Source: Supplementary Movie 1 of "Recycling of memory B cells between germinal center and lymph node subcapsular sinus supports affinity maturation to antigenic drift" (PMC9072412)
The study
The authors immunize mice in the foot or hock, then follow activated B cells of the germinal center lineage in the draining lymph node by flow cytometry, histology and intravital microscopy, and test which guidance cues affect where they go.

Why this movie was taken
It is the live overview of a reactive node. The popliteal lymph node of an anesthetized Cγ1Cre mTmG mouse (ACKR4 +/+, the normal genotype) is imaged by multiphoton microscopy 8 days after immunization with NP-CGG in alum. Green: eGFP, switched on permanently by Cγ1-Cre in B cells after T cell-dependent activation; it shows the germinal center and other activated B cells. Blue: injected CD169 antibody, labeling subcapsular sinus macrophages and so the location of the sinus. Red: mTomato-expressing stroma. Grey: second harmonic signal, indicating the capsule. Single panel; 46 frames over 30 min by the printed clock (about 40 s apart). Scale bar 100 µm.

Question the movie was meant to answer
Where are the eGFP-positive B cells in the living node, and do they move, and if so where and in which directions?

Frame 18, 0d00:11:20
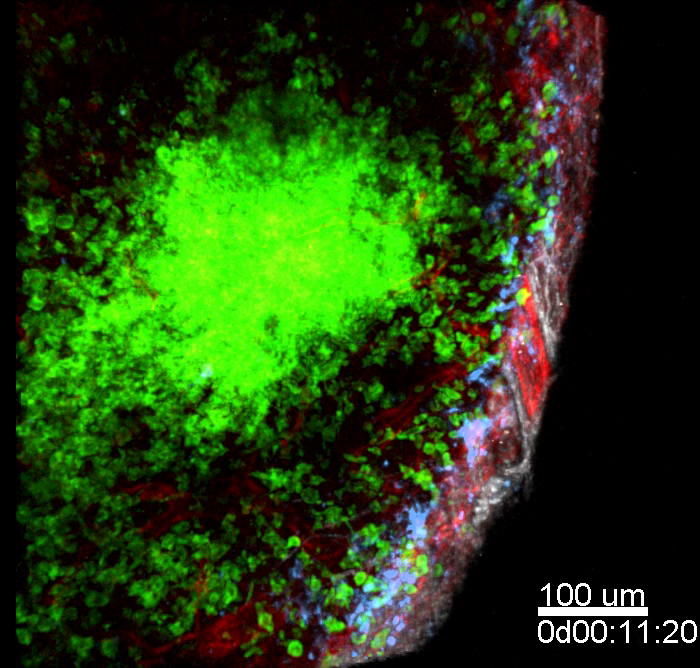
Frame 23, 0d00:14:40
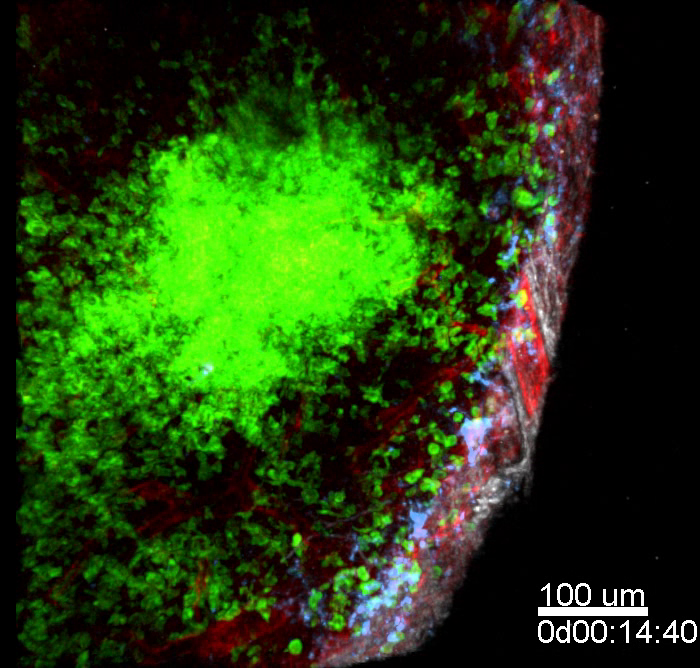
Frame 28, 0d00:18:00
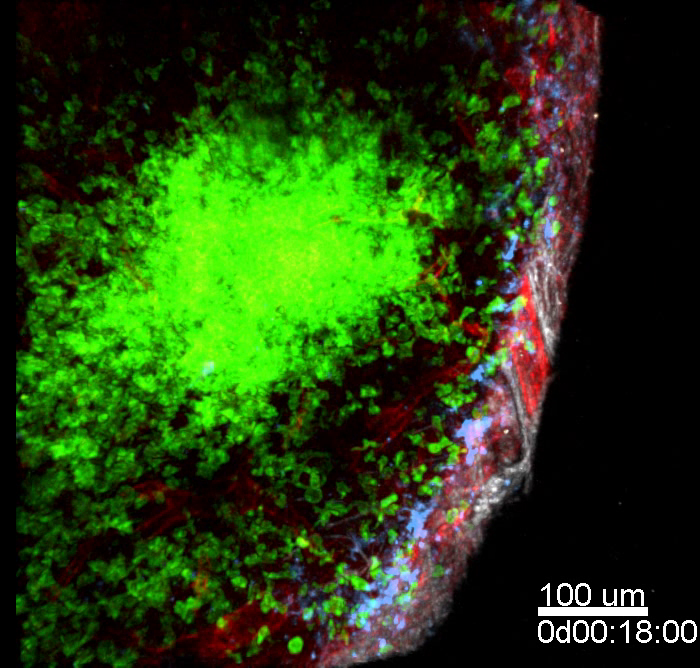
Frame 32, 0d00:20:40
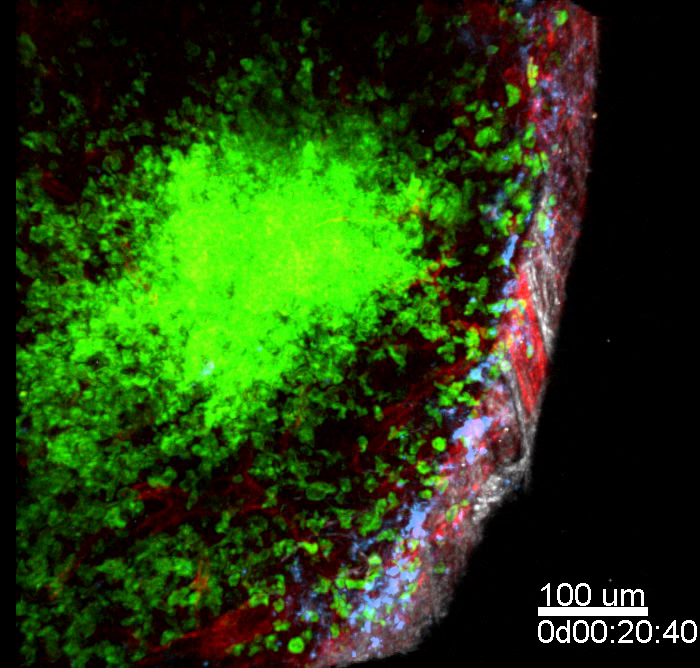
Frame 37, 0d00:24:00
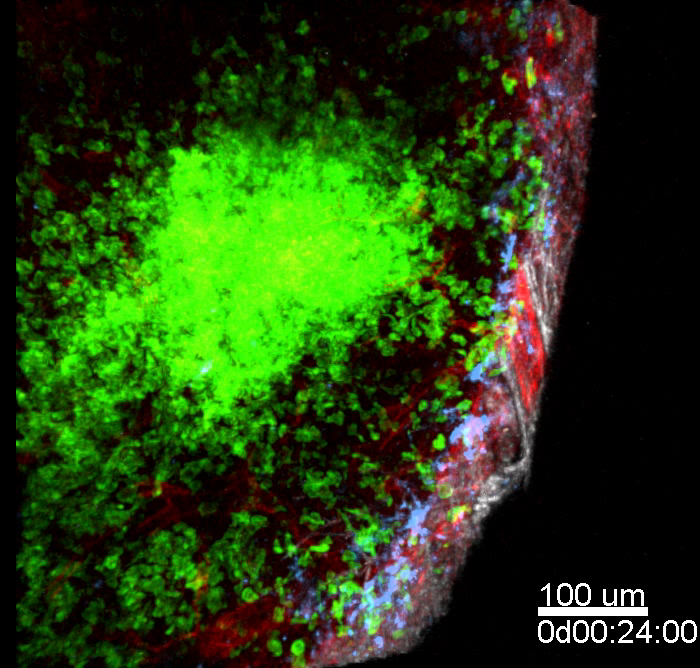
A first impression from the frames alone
Activated B cells accumulate at one site on the sinus wall, and the build-up outlasts the earlier brief gathering. Seen: one bright eGFP-positive cell overlaps the tip of the mTomato-bright structure from about 10:00. Two or more overlap by 14:40-18:00. From 24:00 to 30:00 a crowd of eGFP-positive cells lines its inner margin among macrophages, far more than in the first frames. The earlier gathering nearby loosened within minutes, whereas this one persists to the end. Inference: this could be a preferred docking or entry point, for example where lymph, antigen or a chemokine is locally rich. Other explanations are B cells held up before re-entering the follicle, or the capsular structure sliding over cells already there, because it drifts inward during the movie. The notes mention the late overlap but not this progressive enrichment at one site.

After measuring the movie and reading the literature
Brief B cell crowding beside the sinus wall
In one mouse lymph node, activated B cells seem to pile up at one patch of the wall, but much of this is the patch shifting against its surroundings, and a longer clip of the same recording shows the small crowd thinning out within about ten minutes of the movie's end.

What cannot be settled comes first: the movie is a projection, so whether cells lie below, in or above the sinus floor is untested, and there is one site in one recording.

The picture the first reader described is there. A yellow cell sits at the tip of the red, diamond-shaped structure from about frame 16, and a yellow-green row lines its inner margin in frames 37-46. GFP-over-red overlap there rises from 0.10 to 0.23. It is not special to the site: 2 of 6 other stretches of sinus gain overlap about 2.8-fold.

Whether cell number grows depends on the landmark. Following collagen, GFP area dips and returns to its start (0.197 to 0.201). Following the red structure, it rises 1.4-fold. Blob counts in the narrow strip end higher than they began (1.6-1.8 to 4.0), though most of the movie lies between 2.2 and 3.6; in a wider strip they hardly change (3.6 to 4.0). The landmarks disagree because red moves about 5 µm inwards relative to collagen. Cells once beside the structure then overlap it in projection. That is an inference, and it does not explain everything: some gathering is likely.

The claim of persistence fails. The first part of Supplementary Movie 2 is the same recording, 61 minutes long; 10 of 10 sampled frames of the main movie match it in order, at about 10:40-40:40. GFP area at the margin peaks at 40-44 min, then falls whichever landmark is followed: from 0.41 to 0.18-0.24 on red, from 0.35 to 0.19-0.21 on collagen. The crowd becomes a few separate cells. Blob counts, which are noisier, peak earlier, at 16-20 min, so they do not support steady build-up either. The short movie simply stops at the peak of GFP area.

A preferred docking point is therefore unsupported. Holding before re-entry would be the authors' own theme: they report pauses at macrophages and return to the follicle, long contacts and tracks through this neighbourhood. They do not describe or plot a build-up here; their counts are per field.

The nearest outside result I opened is PMC6105623, where memory B cells scan sinus macrophages and cluster below the capsule after recall. What remains is one brief gathering, partly a matter of tissue movement. Counting cells in the original z-stacks would decide how much was real.

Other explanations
(1) Preferred docking or entry point, about 6%: for, drawn tracks pass through this neighbourhood and the rise survives on the red anchor; against, one wave, no more overlap gain than two other stretches, dispersal, no second site. (2) Cells held before re-entry, about 9%: for, the paper reports pauses at macrophages and re-entry; against, no tracks or depth for this group. (3) Axial drift showing another layer as the main cause, about 15%: for, CD169 in the strip halves and outline changes; against, diamond area is nearly steady, 3262 to 3065 px. It cannot be separated from sliding without the z-stack. (4) Bleaching, gain change or splice: rejected, channel means and frame differences are steady.

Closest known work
PMC9072412 (source, opened): same recording and same pauses at macrophages; makes no claim about a preferred site. PMC6105623 (opened, passages): memory B cells scan CD169 sinus macrophages and after recall cluster below the capsule; differs in rested memory cells and clusters seen days after recall. PMC7048855 (opened, passages): T cells from lymph arrest in the sinus and wander on its floor; other cell type and direction. PMC3365896 (search result only): innate-like lymphocytes close to sinus macrophages. Left as new: nothing firm, only one short gathering beside one red structure. Five searches gave no paper on such a site, which is a limited search.

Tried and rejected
Phase correlation ran away late and was replaced by template matching. A single rigid shift fails because the capsule deforms. Strip offsets of -12 to +12 px: inner ones dip and recover; the strip centre rises from 0.16 to 0.27; outer ones show no lasting rise. Yellow area was rejected as a cell count because red itself rises. My first statement that cell number is flat was narrowed after the two-anchor test. Blob counts merge touching cells and vary by several cells per frame, so crowding inside a clump could be missed. Movie 2 tracks are burned in; cyan and pink lines are largely excluded by requiring green well above blue.

